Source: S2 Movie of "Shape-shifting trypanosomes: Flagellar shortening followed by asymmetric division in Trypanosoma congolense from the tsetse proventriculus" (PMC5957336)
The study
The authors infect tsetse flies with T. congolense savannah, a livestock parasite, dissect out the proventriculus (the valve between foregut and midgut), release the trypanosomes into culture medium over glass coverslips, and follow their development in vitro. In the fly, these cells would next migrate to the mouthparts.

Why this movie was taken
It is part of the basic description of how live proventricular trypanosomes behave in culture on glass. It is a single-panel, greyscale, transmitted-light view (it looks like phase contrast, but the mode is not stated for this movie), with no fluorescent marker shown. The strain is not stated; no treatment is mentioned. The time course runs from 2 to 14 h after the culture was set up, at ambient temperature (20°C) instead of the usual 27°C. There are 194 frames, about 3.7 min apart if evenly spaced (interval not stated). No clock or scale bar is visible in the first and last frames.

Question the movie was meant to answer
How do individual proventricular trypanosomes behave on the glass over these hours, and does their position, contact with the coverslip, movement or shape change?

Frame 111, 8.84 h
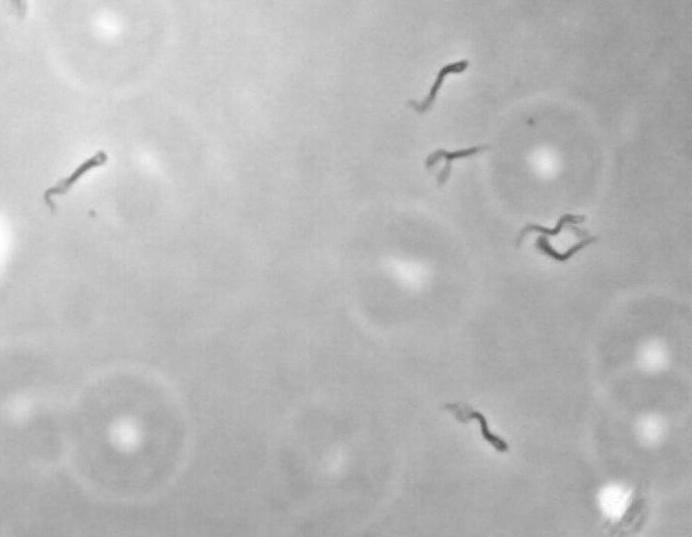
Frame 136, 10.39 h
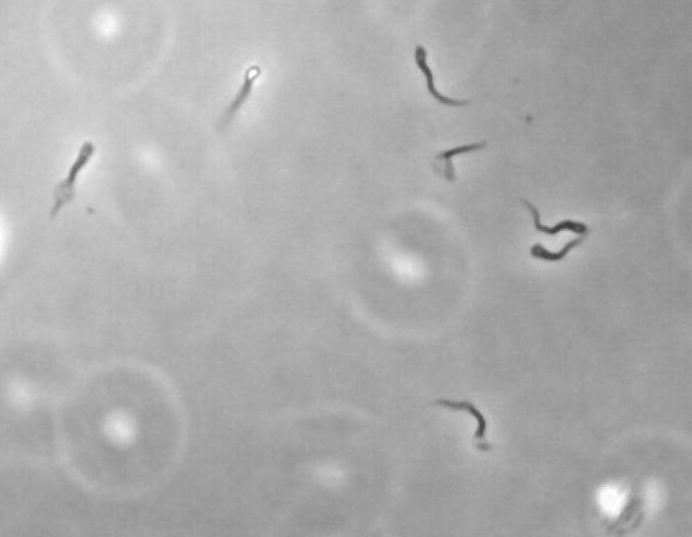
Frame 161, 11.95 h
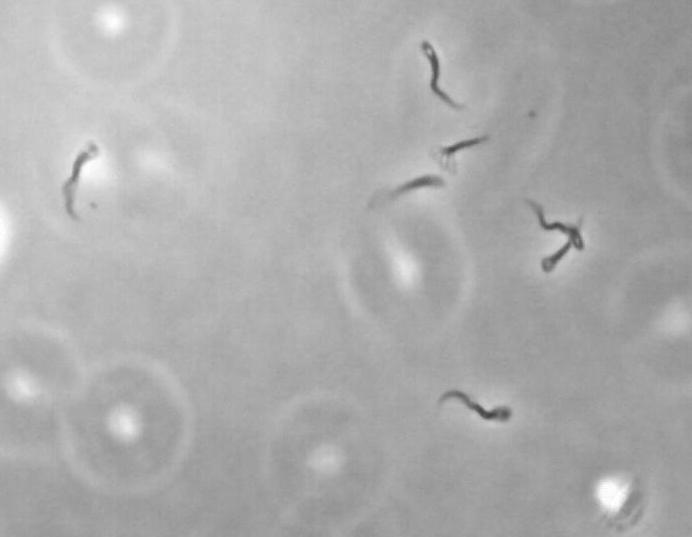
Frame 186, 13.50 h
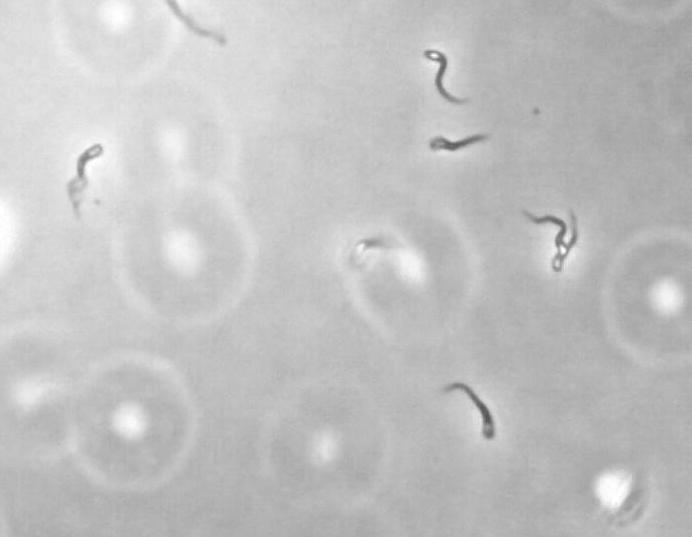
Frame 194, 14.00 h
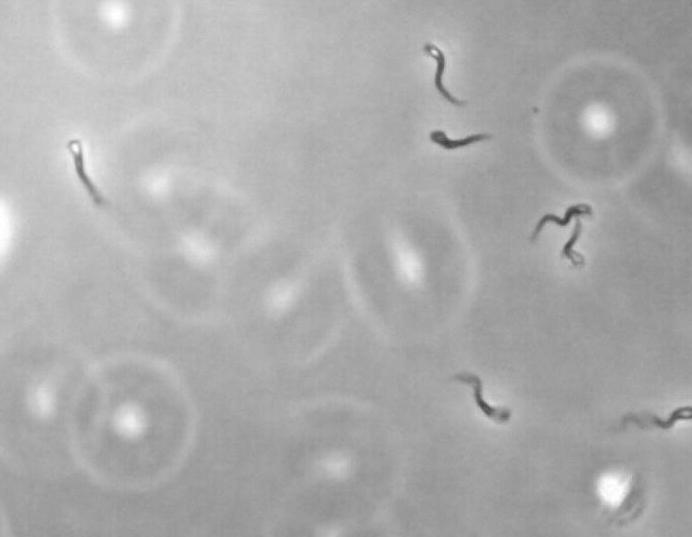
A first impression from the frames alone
A bright-centred, dark-rimmed compartment appears in the posterior end of every attached cell. Seen in frames: rear ends are plain early on. From about 8.2 h, bright-centred bulbs recur, and by 13.5 h they are present in all six cells at many body angles. Established: in trypomastigotes the flagellar pocket opens toward the posterior, and blocked endocytosis in related T. brucei swells this pocket. Inference: the bulb could be an enlarged flagellar pocket or vacuole from slow membrane traffic at 20°C, an osmotic or starvation response, or a normal rounding step. It could therefore be stress rather than development.

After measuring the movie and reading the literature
Attached parasites' rear ends turn bright with time
As tsetse-fly trypanosomes stuck to glass are remodelled, a bright centre appears in their rear ends after about 8-10 hours; the authors already describe this as a blunt posterior that becomes increasingly refractile, and what makes it bright is untested.

What causes the brightness is untested: there is no through-focus series, no fluid or membrane marker and no matched 27C time course. The one proxy I could run, projected cell width, went against a simple thickness account: in none of four single cells did width predict the bright centre, and it did not rise consistently, though early motion blur makes it a weak test.

What is seen is solid. Proventricular T. congolense cells attach by the front end and shorten. Their free rear ends are plain at first; a bright centre then appears in 5 of 5 measured units (four cells and one pair), clearly in four and weakly in the middle cell. Peaks occur in 0-3 of the first 80 frames per unit, and in 13-48 of frames 101-194. First late peaks fall at 8.2-10.5 h. The centre is intermittent: in the last 14 frames it is present in 5-12. A dust speck keeps nearly constant contrast, and at equal cell darkness the share rises from 0% to 52-74% in four units and from 8% to 18% in the fifth. Focus drift is therefore unlikely to explain it, though tilt probably explains the flicker.

The source paper already reports it. S3 follows three of these same cells to 48 h (match r = 0.98), and its legend says they 'develop a blunt posterior, which becomes increasingly refractile'. In the one S3 cell I followed closely, the bright zone enlarges to fill the rear body. Two of the three divide, by the legend. Dividing cells in S4, S5 and, from the fly, S6 are also bright inside, but none of these shows an onset.

I favour normal remodelling (about 60%): published mean width rises from 1.87 to 2.82 um between 2 and 12 h, and a rounder, thicker rear could turn bright in phase contrast. That link is inference. A swollen flagellar pocket or vacuole (about 17%) fits the position: the spot lies 2.6-3.5 um from the tip in four cells, between the published kinetoplast and nucleus. But those lengths come from fixed cells, and Figs 2, 3 and 8 show no evident vacuole. Local refractile material is equally possible (about 17%). Fig 9 shows surfaces only. Pocket swelling is known from T. brucei endocytic gene knockdowns, a different situation.

Verdict: brightening confirmed in this field; 'compartment', pocket and cold stress untested; finding already in the source paper. Only per-unit onset and position are added.

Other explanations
(1) Enlarged flagellar pocket or vacuole, whether developmental or from 20C: about 17%. For: spot centre 2.6-3.5 um from the tip in 4 single cells, between the published kinetoplast (0.4-1.1 um) and rear edge of nucleus (3.7-4.2 um) at 10-14 h; the S1 bright patch is, by eye, in a similar region. The width result leaves more room for a local structure. Against: live and fixed, air-dried lengths differ; the zone later spreads over the rear body (one cell); no vacuole is evident in Figs 2, 3, 8, though fixation could hide one. No pocket, membrane or fluid marker was used.
(2) Local refractile material (lipid, acidocalcisome, lysosome): about 17%. For: bright granules in S1 and S5. Untested.
(3) Focus, tilt or movement producing the onset: about 4%. For: the spot flickers from frame to frame and no focus series exists. Against: constant dust contrast and darkness-matched comparison, clear in 4 of 5 units.
(4) Dying or bloating cells: about 2%. Against: cells stay motile; 2 of 3 in S3 divide. The third is not reported to divide.
The 20C stress idea specifically is untested: S2 and S3 are both at 20C, and no matched 27C time course exists.

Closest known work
PMC5957336 (source, opened): nearest. Same cells, same brightening. What is left is only an onset time per unit (8.2-10.5 h) and a position (2.6-3.5 um from the tip); no new biology.
PMC10337175 (T. simiae, opened at passages): proventricular cells attach, shorten and divide similarly; bloated cells at 24-48 h as cultures died; no mention of refractility in the passages read.
PMC8377397 (review, opened at passages): flagellar pocket enlargement after endocytic gene knockdown in T. brucei; different species and cause.
PMC10919850 (T. congolense REG9.1, opened at passages): attachment and kinetoplast position; no bright posterior in passages read.

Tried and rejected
Width as a proxy for thickness: no association with the bright centre in 0 of 4 single cells reaching p<0.05, and no consistent rise; it counts against my leading reading and lowered it from 75% to 60%. It had no positive control of its own and did not reproduce the published widening, so it is weak. First peak-height run gave no output, redone in a check. Filled-hole count on S3 found 'holes' in 51% of frames before 5.7 h, where none are visible, so it failed its control. Peak height on S3 rose from 1 to 68 by 25-29 h and then fell to 6-17 after 40 h although the cell is bright by eye; box exit or the area cap is the probable reason, not verified, so later values are not used. S1 automatic localisation picked up halo. Transient swimmers as same-time controls were out of focus. Searches for cold- or osmotic-induced pocket swelling gave no match in titles or openings.

